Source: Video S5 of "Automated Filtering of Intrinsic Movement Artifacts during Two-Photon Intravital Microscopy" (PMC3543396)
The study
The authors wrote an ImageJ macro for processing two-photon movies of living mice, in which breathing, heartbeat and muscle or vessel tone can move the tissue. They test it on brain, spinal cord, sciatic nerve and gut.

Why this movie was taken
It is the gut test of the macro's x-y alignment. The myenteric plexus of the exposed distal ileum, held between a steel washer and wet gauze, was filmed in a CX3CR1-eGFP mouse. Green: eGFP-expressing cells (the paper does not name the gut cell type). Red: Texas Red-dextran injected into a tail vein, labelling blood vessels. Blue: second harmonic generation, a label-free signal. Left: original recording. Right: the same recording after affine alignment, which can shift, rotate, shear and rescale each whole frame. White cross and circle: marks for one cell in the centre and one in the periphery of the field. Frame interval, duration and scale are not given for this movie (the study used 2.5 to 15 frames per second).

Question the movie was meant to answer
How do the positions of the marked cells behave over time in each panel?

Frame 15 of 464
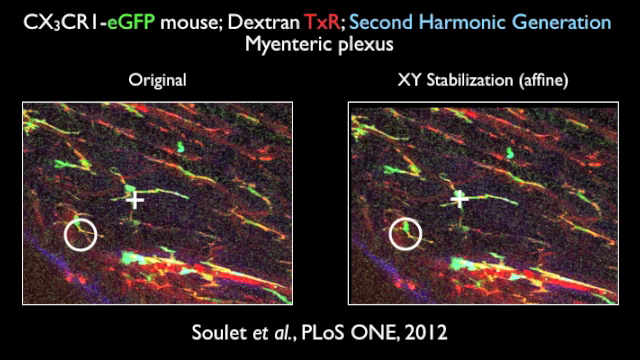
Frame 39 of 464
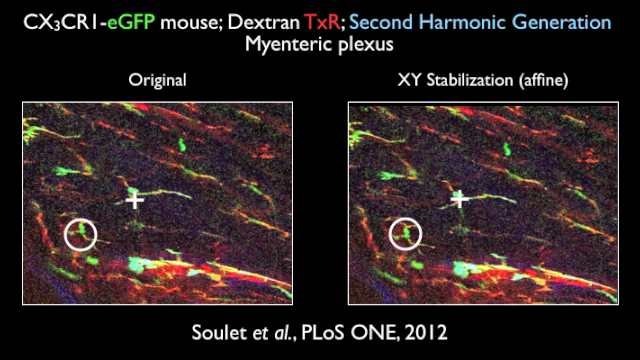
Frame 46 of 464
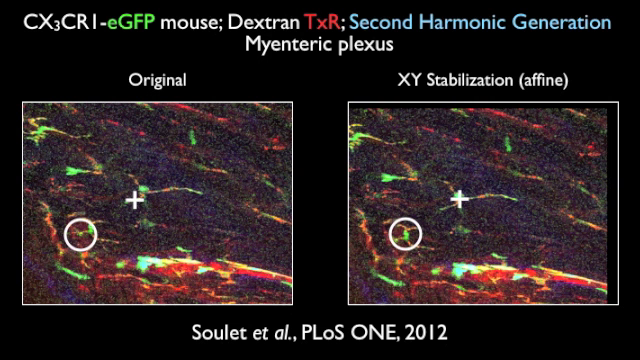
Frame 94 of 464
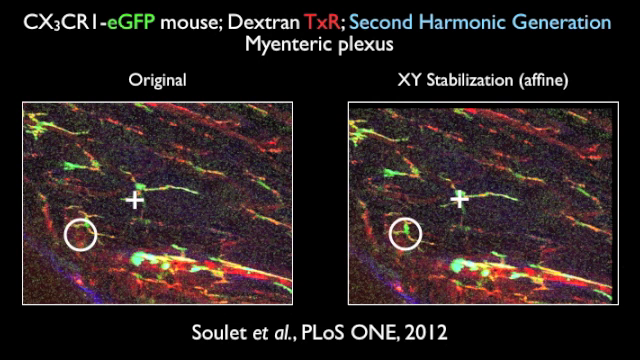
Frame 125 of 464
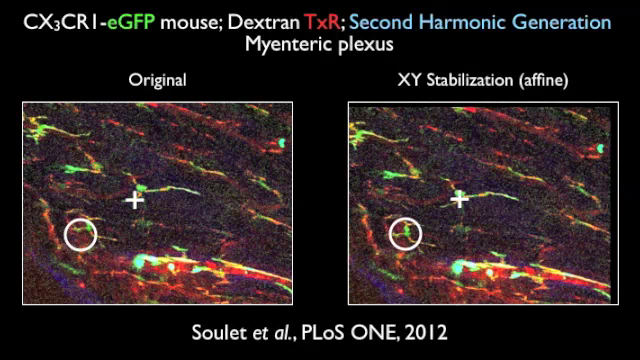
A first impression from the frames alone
An up, sideways, up sequence occurs twice with nearly the same spacing. Seen, using onsets already in the notes: an upward pull at about 12, a sideways pull at about 39 and an upward pull at about 56. The sequence returns at about 266, 293 and 310. Both spacings are about 27 then 17 frames, within the 3-4 frame image renewal. The empty right border of the aligned panel independently shows the two sideways shifts (46-53, 300-305). Inference: this could be a stereotyped motor sequence, for example one muscle layer followed by the other, rather than random jerks. There are only two examples, and the largest stroke (128) is not followed by a matching sideways pull, so coincidence is possible.

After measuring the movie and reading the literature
Gut wall repeats a twist and stretch sequence
In one short movie of a living mouse's ileum, the gut wall twice went through the same order of squeeze and twist, slow relaxation, sideways slide with stretching, and snap back, with the same spacing; two examples cannot rule out coincidence, and the deformation does not look like two muscle layers taking turns.

What cannot be tested comes first. The movie has no frame interval, respiration trace, muscle signal or second gut recording, so cause and generality are open.

The reported order is there, 2 times in 1 recording. After collapsing the file to about 136 images, the wall moves up at frame 12, right at 39 and slightly up at 56, then up, right, up at 266, 293 and 310. Gaps are eight and five images both times. Video S1 shows the same strokes but is the same recording, and the empty border only confirms the tracking.

The tissue also deforms. I compared averaged images on either side of each stroke and bootstrapped the fits. All 6 up strokes twist the field one way and compress it; all 3 sideways strokes twist it the other way. Within the two runs, the sideways strokes expand the tissue on an axis near 120 degrees, with no resolved shortening across it, and the following stroke compresses it again on a similar axis. The third stroke of run one, weak in displacement, is as strong in strain as the first. Brightness changes suggest depth shifts too.

This speaks against two layers shortening in turn inside the field, because the second stroke lengthens the tissue instead of shortening it on a perpendicular axis. It does not exclude a contraction elsewhere pulling on the field. I favour a pull, slow relaxation, stretch past baseline and snap back. Some results count against this neat account: most of the first strain had already relaxed before the sideways stroke; run-two axes differ by 18 degrees; and the sideways stroke at 375 expands on a different axis. Isoflurane makes breathing irregular according to the authors, so a breath or body movement remains a serious rival.

Whether the spacing means anything is unsettled. Random placement reproduces two matching runs in 0.1 to 1.4% of trials for large strokes and up to 8% for all strokes. Shape similarity is significant with compressed amplitudes, but not raw (p=0.15) or for rotation alone (p=0.23). All tests were chosen after seeing the pattern. Only 2 of 6 up strokes start the motif, the largest does not, and no steady rhythm was found.

The paper plots the cells' paths without time and calls the motion peristaltism. Large irregular gut displacements and ordered layer activity are known. What remains is a modest lead: the order, spacing and sign-reversing strain, in two runs.

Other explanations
1. One muscle layer and then the other (about 10%). For: two translation directions in the same order. Against: 2 of 2 sideways strokes in the motif show expansion near the first stroke's axis, not local shortening on a perpendicular one. For it still: a contraction outside the roughly half-millimetre field (scale inferred from Fig. 3) could stretch the tissue passively, so it is not excluded; 375 does have weak shortening across another axis.
2. Irregular breaths or body movement pulling the exteriorised bowel (about 25%). For: isoflurane is drawn in Fig. S1d, and the authors say breathing under it is often irregular; strokes last 1-3 images. Against: decays of about 20 frames and lasting offsets; no steady rhythm. A gasp could still trigger a slow recovery.
3. Unrelated jerks with coincident spacing (about 19%). For: 2 examples, post hoc, p=0.15 and 0.23 in two tests, at least 3 strokes outside the motif. Against: p=0.0009 to 0.08 for timing. Coincident timing could also accompany the other causes.
4. Repeated or spliced frames or encoding (about 1%). Against: amplitudes and passing cells differ between runs; key-frame changes lie near 121, 241, 361.

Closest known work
Nearest: PMC3543396 (opened), the same recording; jumps and paths plotted and called peristaltism. Left as new: order, spacing, and strain that reverses sign, in 2 runs.
PMC10703907 (opened, passages): mouse small intestine with both layers measured; longitudinal contraction peaks ahead of circular. Same: ordered layer activity. Differs: motility rig with pressure and discharge; no such motif in the passages read.
PMC6037484 (opened, passages): live mouse intestine shows persistent small motion and occasional large transient displacements attributed to peristalsis. No repeated sequence in passages read.
PMC7187339 (opened, passages): review; peristalsis causes unpredictable high-amplitude movements despite restraint.
PMC3561410, PMC3622892 (not opened, search openings only): in vivo two-photon small intestine; deducing active and passive muscle states from movement.

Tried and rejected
Steady rhythm: p=0.12. A third copy after 128 or 413: not found. S1 as a longer recording: same strokes, then static. Rotation-only motif: p=0.23. My first reading of the sideways stroke as simple release was narrowed, because relaxation was nearly complete beforehand. First single-image axis estimates replaced by averaged, bootstrapped ones. First tracking run failed technically. S6 is spinal cord, not measured.

